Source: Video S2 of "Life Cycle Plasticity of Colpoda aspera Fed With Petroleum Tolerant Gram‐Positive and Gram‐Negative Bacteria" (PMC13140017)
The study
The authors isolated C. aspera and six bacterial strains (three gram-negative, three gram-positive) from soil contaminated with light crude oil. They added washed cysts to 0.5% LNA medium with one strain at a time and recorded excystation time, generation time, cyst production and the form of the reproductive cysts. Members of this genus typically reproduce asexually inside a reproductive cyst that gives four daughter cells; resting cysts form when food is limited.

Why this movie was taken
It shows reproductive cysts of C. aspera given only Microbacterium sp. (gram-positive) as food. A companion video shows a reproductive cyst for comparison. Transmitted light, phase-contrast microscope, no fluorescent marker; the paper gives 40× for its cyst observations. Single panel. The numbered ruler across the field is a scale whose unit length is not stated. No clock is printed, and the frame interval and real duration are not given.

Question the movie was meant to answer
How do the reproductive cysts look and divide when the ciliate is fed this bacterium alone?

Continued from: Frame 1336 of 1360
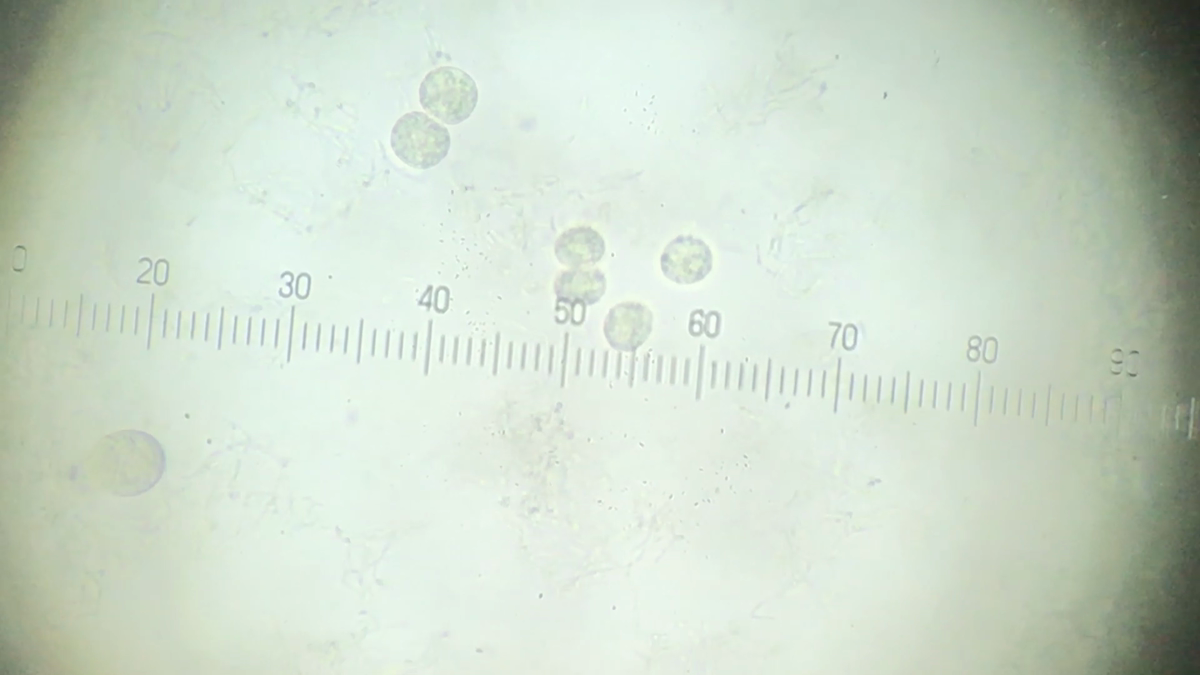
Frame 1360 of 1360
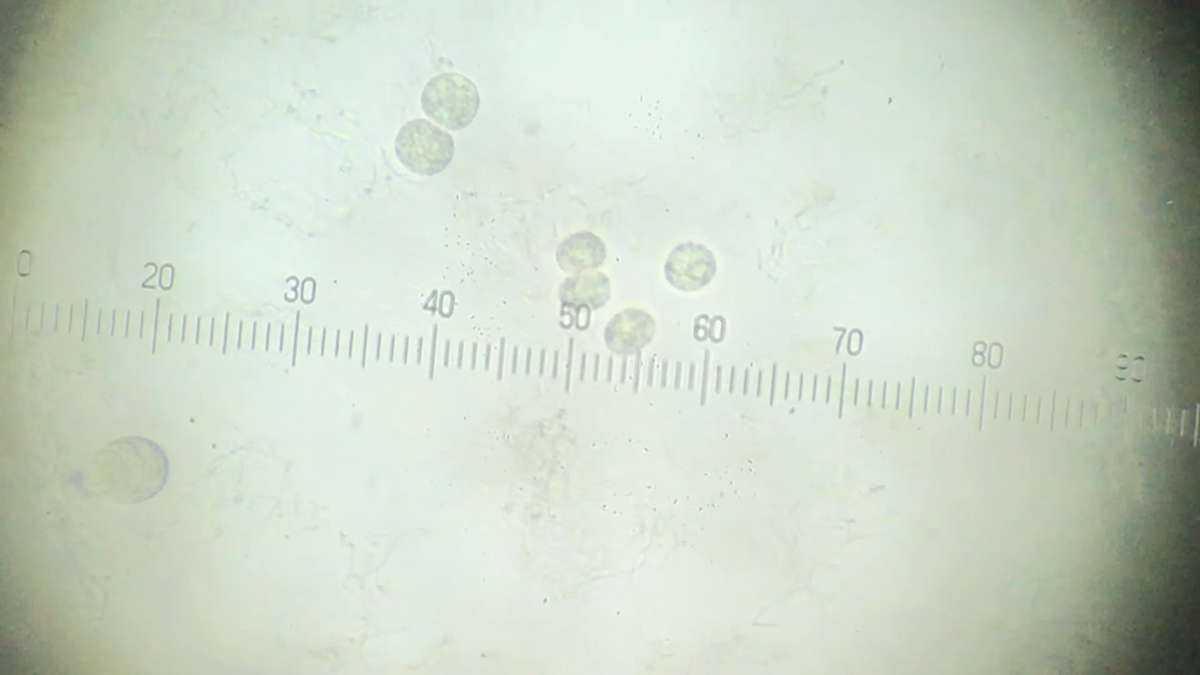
The small free cells and the smaller pair turn a little, while no ciliate divides or is released. The wanderer goes from slightly tall back to a tilted oval at unchanged distance from its neighbours, as a flattened cell rolling under weak ciliary beating would, though passive rolling is possible. The smaller pair's axis swings slightly farther back, and its lower cell now looks rounder, so the flattening I noted at frame 1336 was probably its orientation or overlap. The large sphere remains slightly wide, with its patch to one side and no furrow, as an egg-shaped cell lying on its side would look.

The movie ends with two lasting two-cell groups and no resolved common wall. The larger pair fits Microbacterium-fed cells dividing once into adhering sisters. The smaller pair and the two singles, each nearer a quarter of the large sphere's volume, could instead be products of a second division, but no cleavage was seen. I should also soften "paused": if this is real-time video, which the hand-held shake suggests, it is probably too short to show cleavage.

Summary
Colpoda normally rounds up when well fed and divides inside a reproductive cyst, giving two or four cells (PMC11237667). Here the Microbacterium-fed cells are already rounded at frame 1: one large sphere, one touching pair of medium cells, and four small cells (a touching pair and two singles). Their diameters, close to 1 : 0.8 : 0.65, roughly fit successive halvings of volume, so they probably represent undivided, two-cell and four-cell stages.

No cleavage or release of swimmers occurs through frame 1360, but several cells turn. The larger pair keeps its contact, and its axis and granules stay within about 15°. The smaller pair stays together but swings, probably as a unit, by about 70° up to around frame 640, then back by nearly 30°. The single cell beside it moves off and turns by about 90° in the first hundred frames, drifts back, and keeps turning. The single cell beyond it moves away until about frame 574, comes back almost to touch it near frame 964, then reverses and later tumbles. The large, slightly egg-shaped cell also turns, most clearly by about 45° between frames 592 and 682. The two singles turn at different times, while the surrounding debris stays put, so weak ciliary beating is more likely than a shared current, though cilia are not resolved. Real duration is unknown, so the lack of cleavage does not show arrest.

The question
The movie answers partly. On form, the cells look like separate granular spheres, with no common wall visible around the two- or four-cell group. Frames 1, 964 and 1360 show this best. The companion video of typical tetrads looks different: there the divided cells stay packed inside one round outline, and cleavage planes can be seen within it in the better-focused cells. Here no sphere shows such an internal plane. Small cells shifting independently, between frames 1, 346, 592 and 964, make a tight shared cyst unlikely for that group, if they are siblings. A thin wall or soft layer around the pairs could still escape detection.

On division, the graded sizes suggest one and two rounds on this bacterium alone, but no furrow is followed and parentage is inferred. The companion video's food is not stated, so the contrast does not by itself show that Microbacterium causes the wall-less form.

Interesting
First, the three size classes are near 1, one-half and a little over one-quarter in estimated volume. This could mean two cleavages without growth even when no wall is visible. I am moderately sure; flattening and unrelated cells could mislead. Time-lapse of isolated cells with nuclear staining would test it.

Second, the larger pair stays fixed while the smaller group moves: its pair swings and its singles turn and wander. In C. steinii, reproductive cysts raise cilium and motility genes and lower adhesion genes (PMC11237667), so late daughters here may be regaining cilia while adhesion weakens, without a wall to hold them. I am moderately sure that the turning is active, less so of its cause, because the large undivided cell turns too. High-magnification imaging of cilia, with tracer beads and immobilised cells as controls, would test this.

Third, a patch persists beside the large sphere and sometimes appears joined to it (frame 592). It stays in place while the cell turns beside it, so it is probably debris and not a bud or part of the cell surface. My confidence is moderate, since a cell turning inside a thin fixed envelope would look similar. Focal stacks and a carbohydrate stain for cyst wall, compared across diets, could tell.

